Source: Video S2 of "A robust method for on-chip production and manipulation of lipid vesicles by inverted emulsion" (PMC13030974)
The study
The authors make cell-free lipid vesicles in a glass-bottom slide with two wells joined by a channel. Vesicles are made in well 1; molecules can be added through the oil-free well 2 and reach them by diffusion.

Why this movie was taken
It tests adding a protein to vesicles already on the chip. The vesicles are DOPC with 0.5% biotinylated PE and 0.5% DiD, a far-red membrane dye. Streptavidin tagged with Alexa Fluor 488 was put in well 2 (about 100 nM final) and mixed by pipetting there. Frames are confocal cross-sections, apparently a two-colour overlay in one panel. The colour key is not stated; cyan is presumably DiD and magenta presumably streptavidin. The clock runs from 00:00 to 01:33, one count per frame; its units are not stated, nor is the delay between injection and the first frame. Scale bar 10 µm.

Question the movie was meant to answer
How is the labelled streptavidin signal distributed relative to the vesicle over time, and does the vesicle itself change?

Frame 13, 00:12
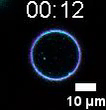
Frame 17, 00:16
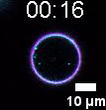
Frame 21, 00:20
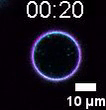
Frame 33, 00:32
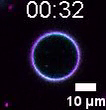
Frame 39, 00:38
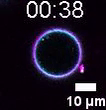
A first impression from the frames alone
The outline starts narrowing just before streptavidin becomes visible, with no slack membrane appearing. The outline is steady at about 23.4 µm until 00:07, then narrows. The streptavidin rim rises only at 00:09 to 00:10. Most of the 8–9% narrowing is over by 00:38, and the outline stays round. A small-solute osmotic front should outrun a protein diffusing from well 2, so this order fits water loss caused by the added solution. But real shrinkage at fixed membrane area would free about 280 µm² of membrane. The 3.5 µm nested rings hold about 38 µm² each, so roughly seven would be needed, and no undulation or tube is seen. Either membrane is stored unseen or the section left the equator.

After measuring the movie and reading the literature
Vesicle outline narrows, probably because focus drifted
In one filmed lipid vesicle the ring-shaped outline narrows by about 9%, and the way its edge blurs and jitters suggests that the microscope was slicing further and further from the vesicle's widest point, rather than that the vesicle lost water.

No z-stack or focus record comes with this movie, so the cause below is inferred, from one vesicle in one movie.

What is seen. The vesicle's rim narrows from 24.6 to 22.4 µm. It leaves its baseline at 00:08, two frames before the streptavidin rim does. All three colour channels agree and both edges of the rim move inward. About two-thirds is done by 00:38, and narrowing never fully stops.

Is the vesicle shrinking? A sphere 9% narrower has lost about 24% of its water and has 17% of its membrane to spare. The injection is diluted about 150-fold, far too much to raise osmolarity by the 30% needed. The contour shows no slack. That alone is not decisive, because deflated vesicles can fold surplus membrane into inward buds and look smooth again (PMC10859933). But the nested bodies seen here show little streptavidin above bleed-through, so they are unlikely to be membrane taken in from the coated surface.

A section sliding off the equator explains more. Because the radius of a slice depends on the square of its distance from the equator, steady drift looks like a plateau and then a fall; no trigger is needed. Drift of a fixed sphere fits as well as an onset model, a tie. Two other signs separate them. The rim broadens by 0.3 px after streptavidin is flat, and the radius jitters about twice as much late as early, with narrower frames having broader rims in 3 of 4 later windows. Simulated drift gives both. Shrinkage at the equator, or with the vesicle sinking on the glass, gives neither; shrinkage seen from a fixed off-equator plane gives high jitter from the start.

Some measurements go the other way. Jitter in frames 13-30 is below simulated drift, the outer halo is larger than simulated, and rim brightness rises 20%, nearer to shrinkage. A mixture is possible.

Other movies do not narrow: 0 of 4, but none contains streptavidin. In mmc7 the section reaches near a cap and returns. In Figure S1A, four streptavidin-treated vesicles look slightly smaller after treatment while others enter or leave the plane (by eye).

The paper reports binding only, with no size over time where searched. I put 80% on an off-equator section making most of the narrowing. The proposed osmotic front is not supported; the reader's alternative, that the section left the equator, is.

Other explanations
1. Osmotic water loss from the injected solution (about 3%). Test needed: matched-buffer injection; not available. Against: 1 µL of 15 µM stock diluted to 100 nM is about 1:150, while a 9% radius loss is about 24% of volume and needs roughly 30% higher outside osmolarity. The sample's sugars and the stock buffer are not stated; with the 600 mOsm of Table 1 the 1 µL would have to carry tens of osmolar.
2. Osmotic loss from evaporation with membrane hidden in buds or tubes (about 12%, alone or added to drift). For: deflated vesicles can look smooth again within tens of seconds, with buds of about 2 µm radius away from the imaged plane (PMC10859933), so 'no visible slack' does not exclude it; frames with a nested body of at least 8 px rise from 3 of 20 (first 20) to 7 of 14 (last 14); rim intensity rises 20%. Against: inward buds formed after coating should carry streptavidin, yet the eight largest nested bodies have red/green 0.23-0.37 (most 0.23-0.30), near the pre-streptavidin rim value 0.23-0.27; most trackable mmc8 vesicles keep their size; rim broadening and rising jitter are unexplained. Buds outside the plane are untested.
3. Real loss of membrane area through streptavidin or light (about 4%). Against: narrowing is detectable before binding and goes on long after binding is flat.
4. Display or measuring artefact (under 2%). No repeated frames, three channels agree.

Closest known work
Nearest: PMC10859933 (opened). Sucrose vesicles in hypertonic glucose lose volume at fixed area, flicker, then become smooth as membrane folds into spherical inward buds, later in the distal hemisphere. Same: round outline, internal spheres. Differs: a known large osmotic step and buds continuous with the outer membrane; here no known step and nested bodies without detectable streptavidin. Nothing is left as new biology: if shrinkage were real it would be a case of this kind.
PMC8252472 (opened at the evaporation passages): evaporation can raise osmolarity enough to divide phase-separated vesicles. Differs: deliberate, two-phase membranes.
PMC8785185 (abstract only): glucose-stressed vesicles turn prolate; no prolate stage here.
PMC5943362 (abstract only): keeping focus in long time-lapses is a recognised problem.
No paper found in these searches ties streptavidin binding to such narrowing.

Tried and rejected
Inner-edge haze versus radius: simulation did not separate drift from shrinkage cleanly, so it is not used. Integrated rim intensity: rises about 20%, closer to conserved-dye shrinkage than to drift, but confounded by bleaching and colour mixing. Fading of the corner neighbour: bleaching, drift or motion. Sideways drift against radius (0.82) is mostly shared trend; detrended -0.08. The first simulation used one run per case and a rim broader than the real one; it was repeated with 6 runs, three axial blurs and two further shrinkage cases. The first mmc8 tracker kept only 3 vesicles and was replaced.

